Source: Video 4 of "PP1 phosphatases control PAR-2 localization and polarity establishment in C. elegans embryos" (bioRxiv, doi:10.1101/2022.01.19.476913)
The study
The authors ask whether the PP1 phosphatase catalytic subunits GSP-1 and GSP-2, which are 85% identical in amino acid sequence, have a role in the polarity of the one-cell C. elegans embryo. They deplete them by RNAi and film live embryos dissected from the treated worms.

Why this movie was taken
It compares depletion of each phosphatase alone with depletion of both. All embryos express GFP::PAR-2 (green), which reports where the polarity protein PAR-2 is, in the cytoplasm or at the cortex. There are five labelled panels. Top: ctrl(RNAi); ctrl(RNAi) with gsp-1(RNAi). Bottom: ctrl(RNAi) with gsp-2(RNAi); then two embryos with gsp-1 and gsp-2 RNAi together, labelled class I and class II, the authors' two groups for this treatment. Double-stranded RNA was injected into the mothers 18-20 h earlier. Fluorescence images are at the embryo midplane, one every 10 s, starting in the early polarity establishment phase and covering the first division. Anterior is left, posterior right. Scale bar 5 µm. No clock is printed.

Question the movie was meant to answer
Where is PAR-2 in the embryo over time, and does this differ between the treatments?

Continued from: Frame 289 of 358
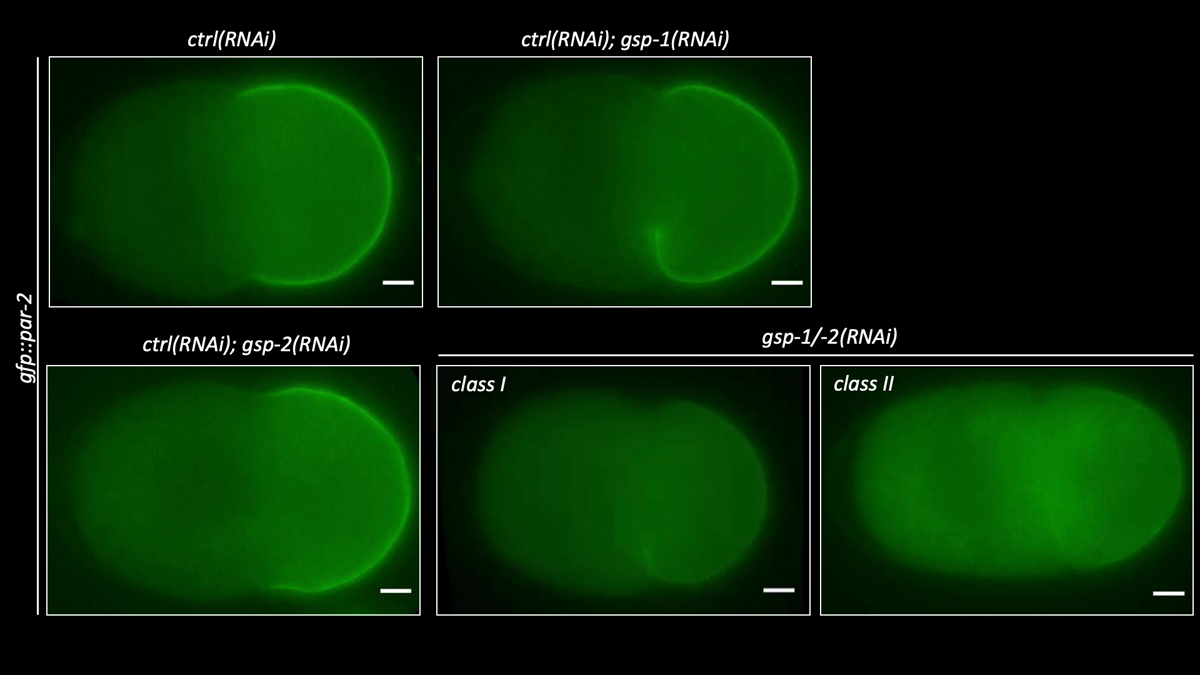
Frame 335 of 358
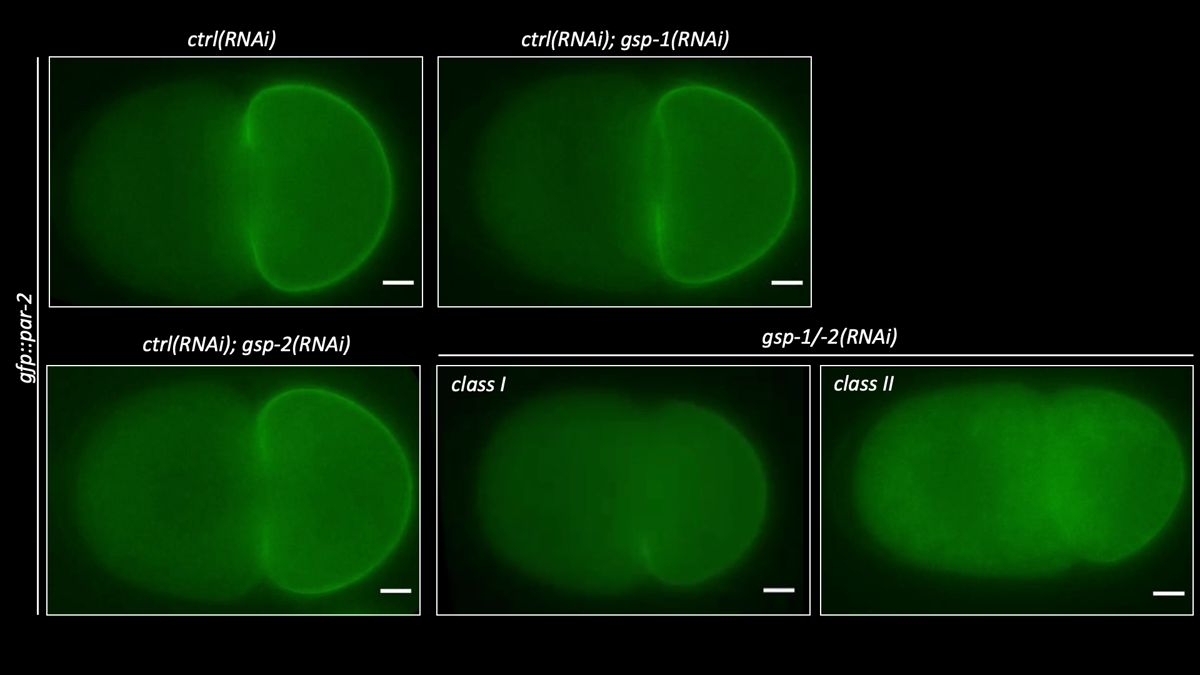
The control and both single depletions are splitting into a larger anterior cell and a smaller posterior cell that inherits nearly all the cortical PAR-2. In gsp-1(RNAi) a PAR-2-lined boundary grows across from one side and spans the embryo within the first half of the interval, as two lines that enclose a narrow lens; its recording then holds on that image. Control and gsp-2(RNAi) furrow more evenly from both flanks and are nearly closed, with a faint gap midway, and the control holds there shortly before the end. PAR-2 follows the ingressing membrane, probably carried in with the posterior cortex and loading on new membrane. Its outer rim dims somewhat, perhaps through spreading or bleaching. Either subunit alone still appears to support polarity through division.

Both double-depleted recordings also stop early in this interval and repeat a last image, so their incomplete furrows say nothing about whether cytokinesis finishes. Class I ends with shallow notches, a short streak on one flank and a weak posterior rim. Class II ends with a two-sided indentation. Its broad bright zone beside the cleavage site is cytoplasmic rather than a PAR-2-lined cortex, so its loading remains weak.

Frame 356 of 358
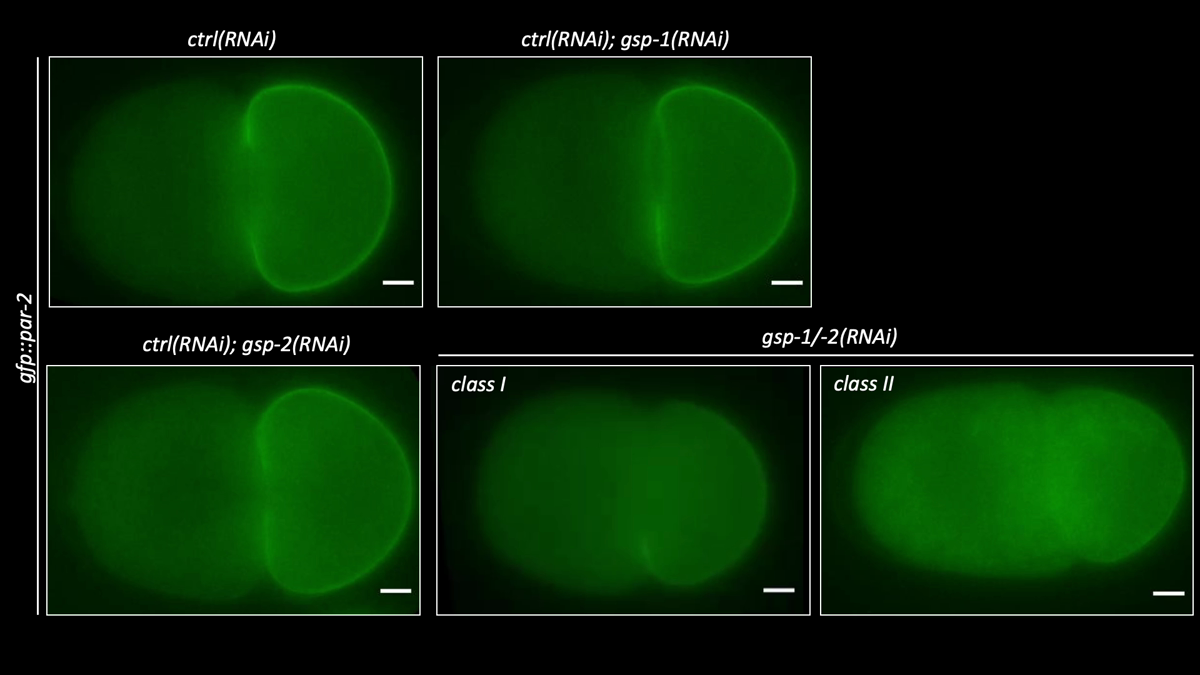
The gsp-2(RNAi) embryo closes its cleavage furrow, the only clear change in this interval. Its two PAR-2-lined furrow tips approach steadily, and the gap between them fills until a faint, continuous boundary separates a larger anterior cell from a smaller posterior one. PAR-2 stays on the posterior cell's cortex and along the new boundary, so polarity survives division with GSP-2 depleted, as it did with GSP-1 depleted. A diffuse PAR-2-poor area in the anterior cell is probably its re-forming nucleus. The other four embryos repeat their last images and add nothing new.

Overall, PAR-2 forms an early and lasting posterior domain with either subunit depleted. With both depleted, most PAR-2 stays cytoplasmic and only a weak posterior rim forms: in class II from late establishment, fading at division, and in class I only during probable mitosis. This suggests that GSP-1 and GSP-2 act redundantly, perhaps by opposing PKC-3 phosphorylation of PAR-2, which this movie does not test.

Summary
The one-cell embryo sorts PAR proteins into opposing cortical domains, then divides along that axis. No clock is printed, but each 10 s image is held for about three movie frames, so one frame is about 3.3 s; the first image is held for 15 frames. At frame 1, PAR-2 is loading on the posterior cortex in the control and both single depletions. Their caps strengthen and extend to the pseudocleavage furrow by frame 80. Between about frames 105 and 171, furrows relax and pronuclei probably meet, yet PAR-2 stays. This fits known mutual exclusion between PAR-2 and anterior PARs. Caps hold through probable mitosis to frame 244. Cleavage furrows begin between about frames 252 and 285, near the PAR-2 edge, and the smaller posterior cell inherits nearly all cortical PAR-2. By frame 356, a boundary spans the gsp-1 and gsp-2 embryos; the control's last image, from frame 326, is nearly closed. Both double-depleted embryos keep PAR-2 mostly cytoplasmic. Class II gains a weak posterior rim from about frame 70, strongest near 220 and fading at division. Class I gains one only from about frame 195. Their recordings end at about frame 300, before furrows finish.

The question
PAR-2 occupies a lasting posterior cortical domain in the control and after depletion of GSP-1 or GSP-2 alone (frames 126, 195), and marks the posterior cell at division (289, 356). With both depleted, loading is weak and late: class II has a modest posterior rim (126, 195), and class I has none until a trace appears around 195 that becomes a weak rim by 244. Both reach furrowing (289). So the treatments differ in when and how much PAR-2 loads, and one subunit appears to cover for the other. The rim stays posterior even when both are depleted, so the movie shows impaired loading and not lost direction. It answers clearly for these five embryos, but only partly in general: one embryo is shown per panel (the authors' legend gives 11 class I and 3 class II embryos), depletion is not shown, and bleaching and unknown display scaling prevent comparison of amounts. It does not show why loading fails. Companion movies from the study fit opposing kinase and phosphatase: PAR-2 surrounds the cortex in pkc-3 mutants and becomes posterior again after gsp-2, but not gsp-1, depletion.

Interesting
1. Class I and class II furrow slightly posterior of mid-embryo (frame 289), at about 0.55 and 0.6 of embryo length from the anterior, against 0.5 to 0.58 in the other three, despite little cortical PAR-2. The weak rims, anterior PARs or spindle pulling may preserve this asymmetry. Confidence is moderate, because the furrows are incomplete. Test by measuring both cell sizes in many embryos with labelled spindles and PAR-6.

2. Class I has a deep anterior-side indentation at frame 1 that relaxes by frame 80 without PAR-2 loading; its weak rim appears only some 6 minutes later. Cortical contraction may continue when PAR-2 cannot load, and a slower route may load some PAR-2 during mitosis. I am confident of the shape change and the late rim, less so that the indentation reflects polarising flow. Test by imaging myosin NMY-2 with PKC-3, and ask whether inhibiting PKC-3 (an inhibitor-sensitive allele exists, PMC9391946) or using non-phosphorylatable PAR-2 restores early loading.

3. In gsp-2(RNAi), PAR-2 streaks at the posterior cortex (frame 112) are followed by bright patches on opposite sides of the posterior pronucleus (120), then a spot beside the meeting pronuclei (126); gsp-1(RNAi) shows smaller spots. They might be membrane pulled inward by microtubules, as invaginations containing PAR-2 are in embryos with a weakened cortex (PMC2924899), or PAR-2 near the centrosomes. Confidence in the position is good, in the cause low. Test with membrane and centrosome markers, faster imaging and control comparisons.

